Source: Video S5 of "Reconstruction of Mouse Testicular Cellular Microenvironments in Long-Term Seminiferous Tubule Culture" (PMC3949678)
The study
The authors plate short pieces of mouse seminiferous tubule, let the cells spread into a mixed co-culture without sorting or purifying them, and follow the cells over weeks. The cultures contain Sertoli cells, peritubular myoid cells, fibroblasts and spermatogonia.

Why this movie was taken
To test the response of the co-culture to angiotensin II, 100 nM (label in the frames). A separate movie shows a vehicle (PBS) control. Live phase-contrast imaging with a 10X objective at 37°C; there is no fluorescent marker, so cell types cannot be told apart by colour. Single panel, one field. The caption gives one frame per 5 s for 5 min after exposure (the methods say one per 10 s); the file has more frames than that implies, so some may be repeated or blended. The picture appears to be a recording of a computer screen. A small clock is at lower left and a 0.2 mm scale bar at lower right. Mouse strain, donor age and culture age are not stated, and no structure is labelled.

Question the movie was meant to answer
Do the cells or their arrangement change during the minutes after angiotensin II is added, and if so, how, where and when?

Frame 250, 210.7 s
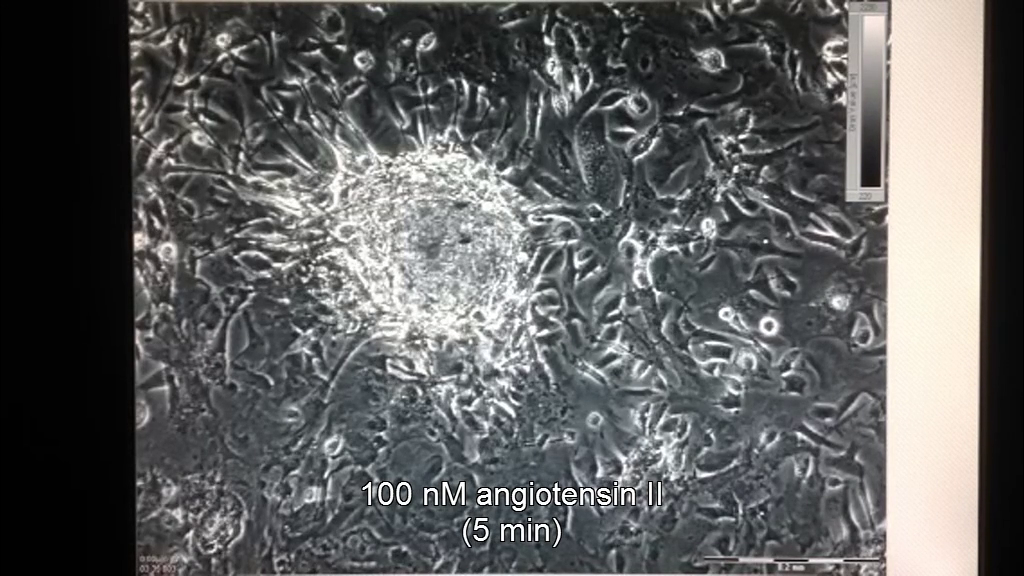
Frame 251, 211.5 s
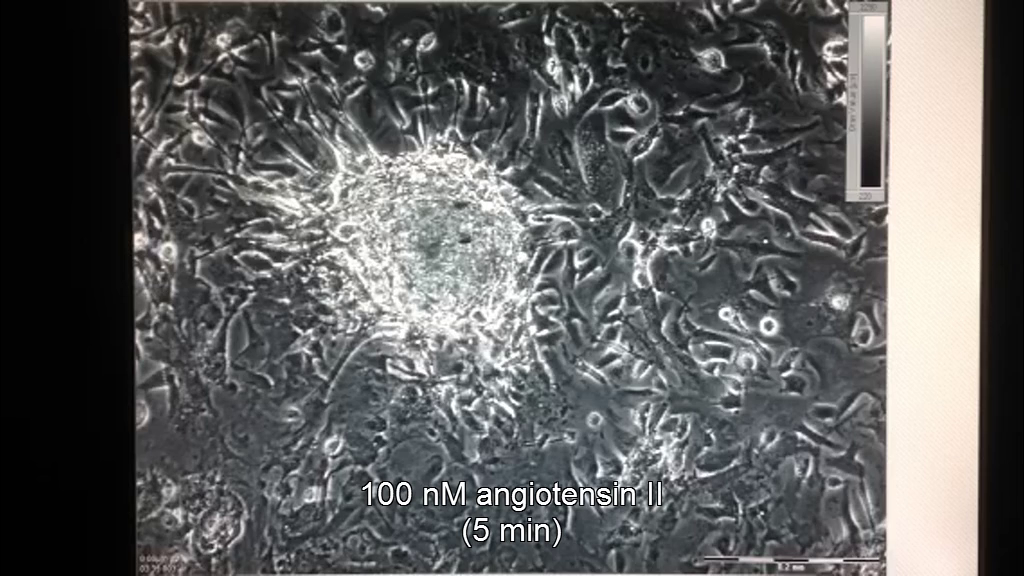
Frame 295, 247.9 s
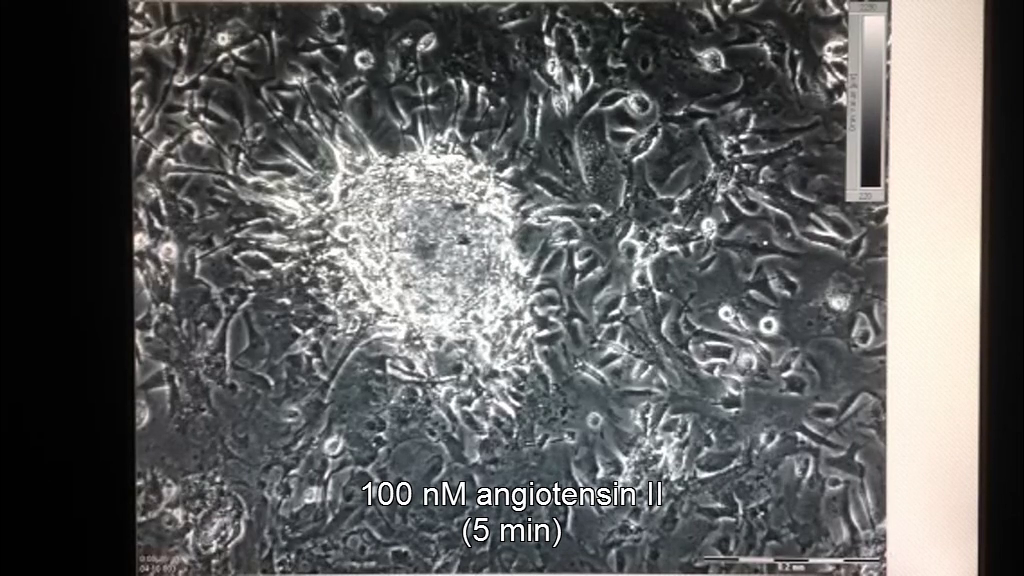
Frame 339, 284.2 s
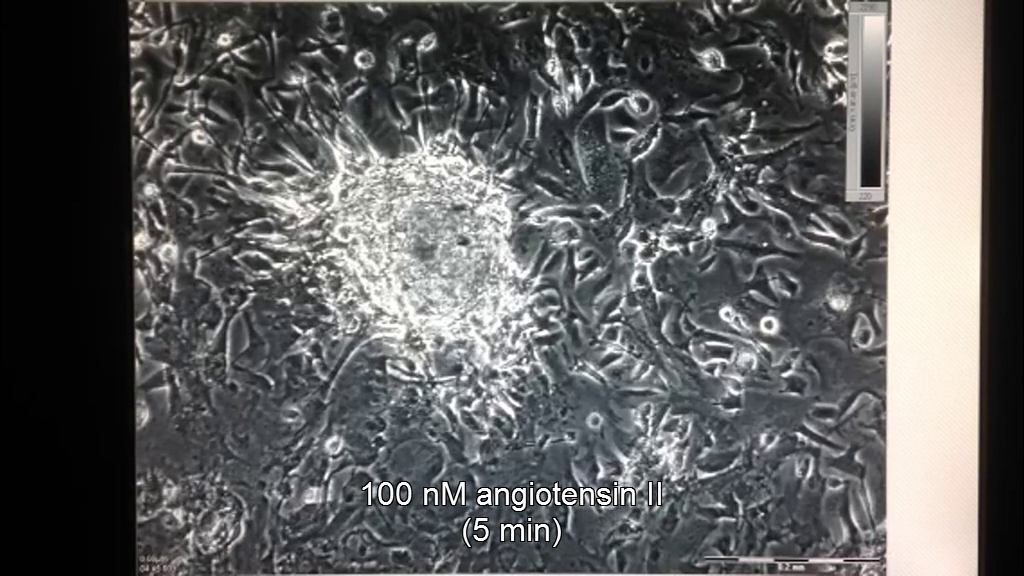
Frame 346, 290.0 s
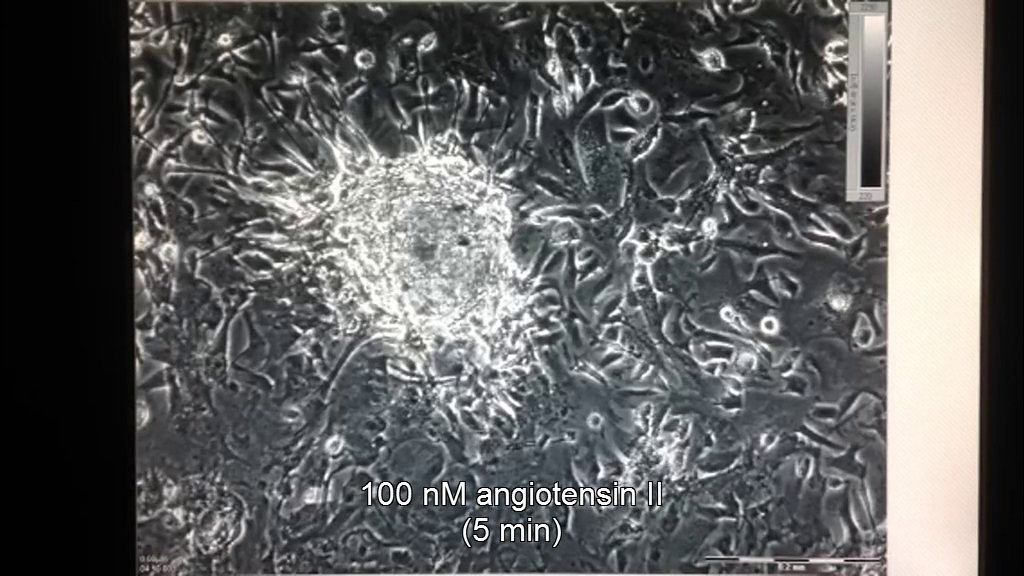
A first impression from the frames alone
Late, fast, one-sided retraction of the mound about three and a half minutes in. Seen: this rim hardly moved during the first pull. Between 216.5 and 247.9 s it draws in by roughly 6 to 8 µm, a dark gap opens beside it, the speed then decays, and the gap is still open at 290 s. The neighbours stay put, so this is not drift. Established: agonist contraction of smooth-muscle-like cells usually starts within seconds to tens of seconds, so a sharp start minutes later on the opposite side is not a simple contraction curve. Inference: tension built early and was released when adhesions on the weaker side slipped, or cells on that side responded late. The separate PBS movie showed only 1 to 2 µm of rim movement, but it is one field from another culture.

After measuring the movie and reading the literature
Late one-sided retraction in an angiotensin-treated culture
In one mouse testis culture treated with angiotensin II, the east edge of a cell mound drew back about 10 µm and a gap opened beside it some three and a half minutes in, the last of four separate pulls in the field; why it came late is untested.

What could not be tested comes first. There is one treated field, one vehicle field, no frames before the drug, no inhibitor and no force or adhesion signal. Drug dependence and mechanism are therefore inferred.

The event itself is real. In a mound of mouse seminiferous tubule cells, filmed after 100 nM angiotensin II, the east rim was nearly still from about 165 to 200 s. It moved from about 205 s, peaked at 0.2-0.4 µm/s near 217-227 s, and had travelled 6-12 µm by the end. A gap opened beside it, widening from 1.6 µm at 210 s to 10.6 µm at 288 s. Neighbours moved 0.3 µm or less, and displacement fell from the free edge to nil across the mound. Start is slightly earlier than reported, and the upper rim had already moved 3-4 µm at about 110-150 s.

It is not a special second phase. An automatic count finds four sites with over 3 µm of movement in 40 s: the northwest rim from about 9 s, upper right from about 92 s, lower right from about 112 s, and the east rim. The PBS movie has none, although it has two small movements of 2.5-2.6 µm; at a 2 µm threshold the score is three against two. PBS mound rims moved 0.9 µm or less, and a planted shift was recovered at about 80% of its maximum. A gap or hole is visible at two of the four angiotensin sites.

I favour failure of a weak attachment under contractile tension, followed by peeling, at about 55%. The quiet wait, the gap, the strain profile and a hole whose two sides moved apart at upper right support it. Several results go against it or do not help. Sudden-start decay fits better than a sigmoid in all three east-rim bands, but the early northwest pull, where I saw no gap, has the same shape. Two of three bands prefer a 6-8 s build-up. Motion at the upper rim begins before the measured gap widens clearly. East neighbours show no outward recoil. Late active contraction by local cells therefore stays a serious rival, at about 33%, and could be the trigger.

The source paper reports angiotensin-induced contraction and, separately, tearing of untreated networks over hours; passages read give no timing or staggering. Contraction of peritubular cells within seconds to minutes and contraction-driven detachment in other tissue are known. What remains new is a measured sequence in one field: a new case of a known kind.

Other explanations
1. Late active contraction by E-side cells (slow peptide arrival, later contractile phase, cell-to-cell relay), about 33%. For: 6-8 s build-up in 2 of 3 bands, motion before the clear gap, staggered starts at 92-112 s elsewhere, progress along the rim, and human peritubular cells responding to ATP over seconds to minutes. Against: a gap opens and neighbours are not pulled inward first. It may also be the trigger of a detachment.

2. Spontaneous tearing or movement unrelated to the drug, about 10%. For: untreated networks tear and regrow over hours; 2 small movements of 2.5-2.6 µm occur in PBS; no baseline. Against: 0 PBS sites above 3 µm against 4.

3. Pipetting, flow or temperature disturbance, about 2%. Vehicle did not show it, though its early minutes may be missing.

4. Drift, focus, codec or splice, under 1%: neighbours are still and motion lasts over more than 12 exposures.

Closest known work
Nearest: PMC3949678 (source; opened, passages read): the same movie, general contraction, and tearing of untreated networks. Left as new: the timing, one-sidedness and staggered order in this one field.

PMC7840184 (opened, passages read): ATP contracts mouse tubules with minimal delay after calcium; human peritubular cells shrink within seconds to minutes. Same cell class; different agonist; no mound detachment in the passages read.

PMC6398478 (opened, passages read): contractile stress detaches epithelial monolayers from tube walls. Same principle; other cells; days.

PMC11285874, PMC2684528, PMC7842913: openings only, on aggregates and cell retraction. Seven other searches (29-32 cover them with the one above) found no closer match. Ref. 40 of the paper (angiotensin and myoid cells) was not opened, so absence from the literature is not established.

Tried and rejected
Brightness-threshold rim tracking failed, because neighbours are equally bright. A block count that subtracted median position was wrong (after a crash) and was redone. Outward recoil of E neighbours was sought and not found. Curve shape was tried as a test of recoil against contraction and is not diagnostic, since the early NW pull has the same shape. 'Four attachment failures' was dropped: only 2 of 4 sites show a gap. The N-rim box in a check starts after the first pull, so a check was used for that pull.

